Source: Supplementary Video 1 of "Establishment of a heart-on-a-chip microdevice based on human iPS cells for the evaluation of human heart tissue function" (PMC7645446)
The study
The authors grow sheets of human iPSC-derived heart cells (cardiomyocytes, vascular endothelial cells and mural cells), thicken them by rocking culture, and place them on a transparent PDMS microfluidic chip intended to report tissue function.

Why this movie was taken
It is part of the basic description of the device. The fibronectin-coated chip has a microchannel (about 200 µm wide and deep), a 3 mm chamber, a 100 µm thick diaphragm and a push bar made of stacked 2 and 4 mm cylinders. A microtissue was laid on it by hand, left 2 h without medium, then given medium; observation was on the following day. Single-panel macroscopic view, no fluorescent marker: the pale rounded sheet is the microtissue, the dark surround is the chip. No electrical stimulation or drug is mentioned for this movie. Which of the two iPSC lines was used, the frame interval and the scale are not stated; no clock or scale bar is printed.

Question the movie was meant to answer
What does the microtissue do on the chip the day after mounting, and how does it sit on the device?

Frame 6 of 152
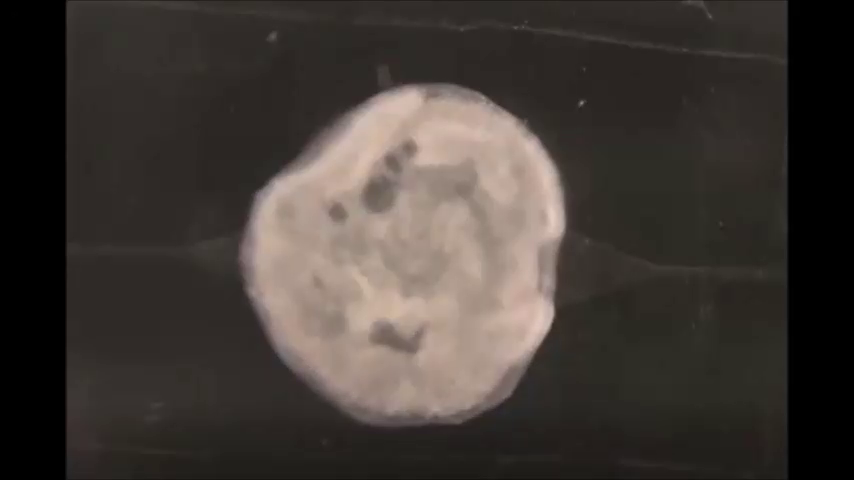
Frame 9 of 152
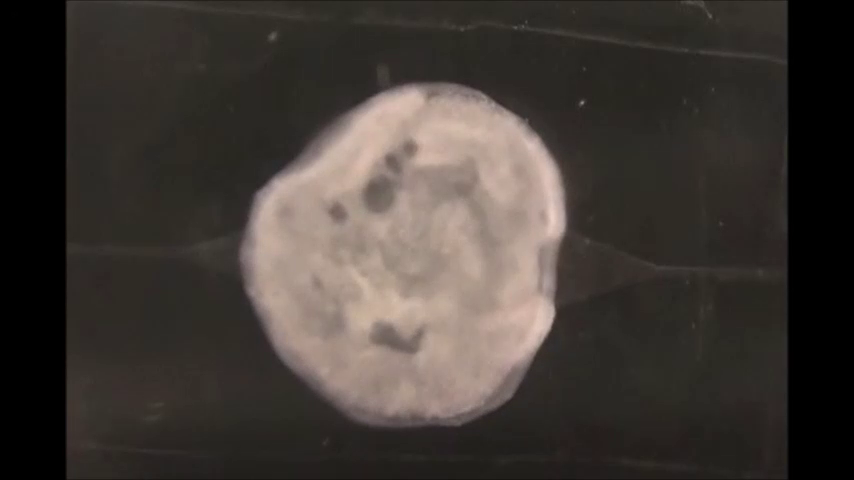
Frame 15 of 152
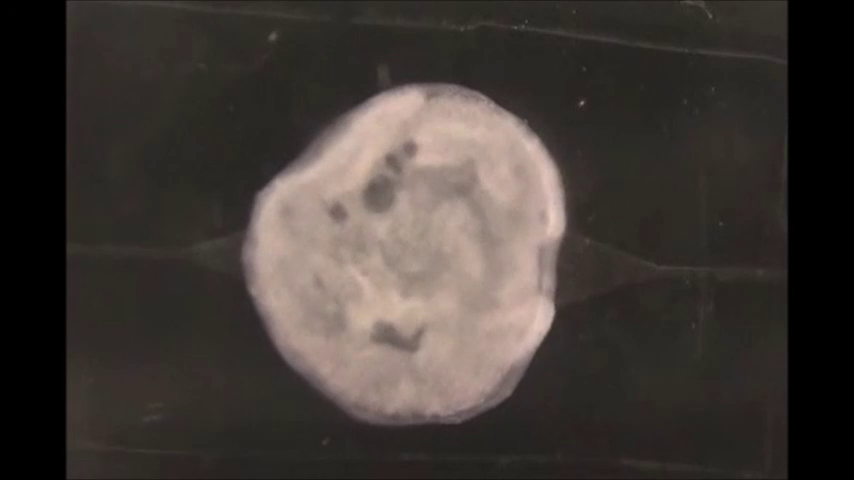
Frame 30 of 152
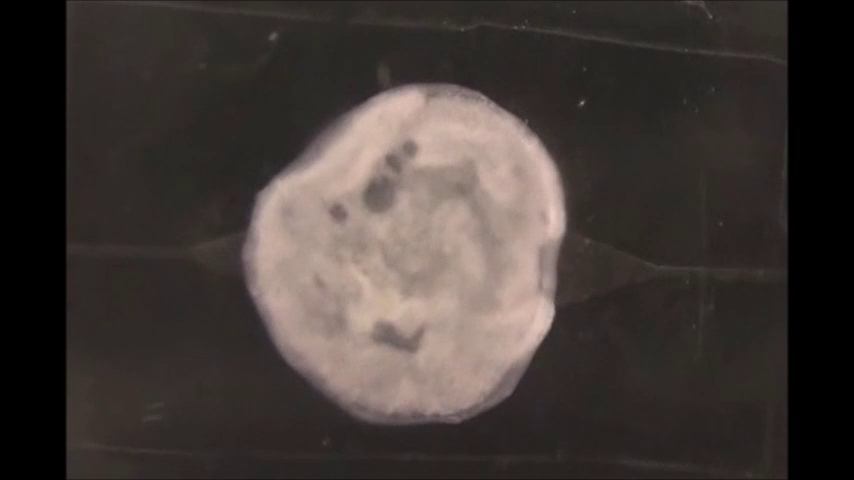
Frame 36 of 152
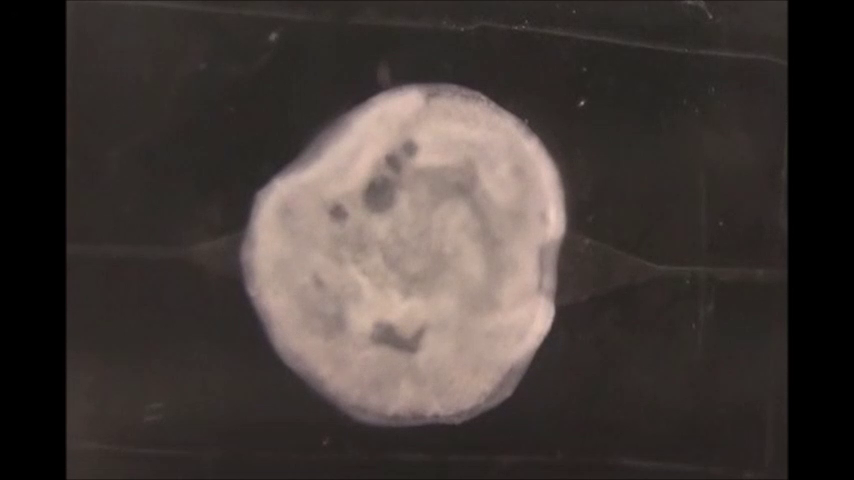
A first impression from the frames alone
The sheet seems to widen, not shrink, in the brief active phase of each beat. Seen, by the notes' tracking: in five cycles the outline steps outward quickly, gains about two percent in area, then eases back and rests longer in the inward position. Established: shortening cardiomyocytes normally pull the edges of a flat sheet inward. Inference: the sheet may be domed or draped over the push bar, with drooping or curled edges that active tension lifts and flattens, or shortening may be mostly through the depth with in-plane spreading. If so, an edge-tracking readout on this chip would have the opposite sign to the usual one. The alternative, a tonically shortened sheet with brief lengthenings, fits the quick step and slow return less well but is not excluded.

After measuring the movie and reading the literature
Heart sheet spreads outward on each beat
Seen from above, one lab-grown human heart-muscle sheet laid over a soft post became about 2% larger, not smaller, in the short active-looking part of all five filmed beats, but no test in this movie shows whether that part is the contraction.

Two things this movie cannot tell come first: it carries no calcium or voltage signal, so which phase is contraction is untested, and it has no side view, so the mechanism is untested.

What is seen is clear. One thick sheet of human iPSC-derived heart and vascular cells lies over a small PDMS post with its rim toward a thin diaphragm. The authors intend beating to shorten the flanks and press the post down. In 5 of 5 beats the outline instead steps outward for a short time, gains 1.7-2.1% in area, and rests inward. Three brightness thresholds agree. Texture inside the sheet spreads as well, in 5 of 5 beats more outside the post than at its core, against nearly zero between rest frames. The lower-left rim moves most and first, the top follows by about one image, and the right notch and upper-left fold stay put. Chip marks away from the tissue hardly move; marks right beside it move 0.3-0.6 px.

A simple rise of the whole sheet toward the lens would move all margins and enlarge centre and rim alike, so it is unlikely. The paper's own volume figures also imply sub-micrometre diaphragm travel.

Is the outward pulse systole? By analogy, probably (about 70%). In Video 3, another preparation, tissue leaves a flat rest within 0-3 file frames of the calcium rise in 6 of 6 beats, and the displaced phase is short. Against this, the rise here is only slightly steeper than the fall, and the particle traces of Fig. 3 can be read the other way. A tonically short sheet that briefly relaxes keeps about 25%.

If it is systole, muscle is still shortening; the camera sees a curved object in projection. A hanging rim may straighten, or thickening flanks may pull the upper face outward. Spreading over the post itself shows that rim lifting alone is insufficient, and the post height is unclear: 1 mm sheet in the text, 200 um in Supplementary Figure 1. Video 3 gives no usable strain sign.

The paper reports only spontaneous beating of a well-attached tissue. A rim moving 45-60 um outward suggests the lower left of this tissue is not firmly fixed. MUSCLEMOTION, used there, lacks direction. The nearest opened work links sheet contraction signals to attachment, without plan-view widening. The claim covers one tissue: its edge motion should not be read as shortening without a calcium trace or side view.

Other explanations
1) Outward = relaxation of a tonically short sheet (about 25%). For: muscle shortening then has its usual sign; rise and fall are nearly alike; the Fig. 3b/3c labels could be read so. Against: long flat inward plateau; in Video 3 the brief displaced phase is the high-calcium one in 6 of 6 beats. Not excluded.
2) Whole sheet moves toward the lens, pure magnification (about 3%). For: uniform zoom plus shift explains 83% of squared motion. Against: pinned notch and fold, strain outside above core in 5 of 5, delay across the sheet in 5 of 5, and the paper's stroke volume of 0.38 nL, which by its equation 2 gives about 0.16 um of diaphragm travel. Local tilt or lifting toward the lens is not excluded and belongs to the main explanation.
3) Exposure, refraction, shake or compression (about 2%). Against: three thresholds agree, chip away from the tissue is still, interior texture moves. Exposure drifts in frames 6-45, so beats 1-2 are weaker evidence; beats 3-5 are free of it. Marks beside the tissue do move 0.3-0.6 px.
4) Passive stretch of visible regions by shortening elsewhere (known in monolayers). Against as a full account: very little visible convergence. Possible if the shortening part is hidden in flanks or underside, in which case it merges with the main explanation.

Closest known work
Nearest opened: PMC9299844 (keyword passages), hiPSC-cardiomyocyte monolayers including thermally detached and reattached sheets. Same: contraction signals of cell sheets depend on attachment, and a 1D model has low-calcium cells stretched by neighbours. Differs: microscopic, flat, multiphasic; the passages read have no outline widening. Left as new: only the measured sign of the plan-view outline change in one draped sheet.
PMC5805275 MUSCLEMOTION (keyword passages): says it lacks vector orientation, so direction is hard to assess; this explains why the sign would go unseen.
PMC12004430 (keyword search, no matching passage): hemispherical PDMS ventricle, not assessed further.
PMC4043838 (abstract only): 2D left-ventricle strain is affected by through-plane motion; same principle, whole heart.
PMC5965888 (abstract only): force of hiPSC cardiac cell sheets; no match in the abstract.
Ten searches of titles and abstracts only; absence is weak evidence.

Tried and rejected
Phase correlation of chip landmarks: it also missed visible tissue motion; replaced by gradient tracking checked with a known 1 px shift. Dark-hole areas as strain gauge: too noisy. Video 2 particle shift as a systole clock: near-symmetric pulses, no tissue in view, side-dependent label. Video 3 bright-patch area and patch separation: the first noisy, the second changes sign with threshold. Wave speed: delay at or below one image interval and frame rate unknown, so none claimed. A first five-beat script gave no output and was rerun smaller.

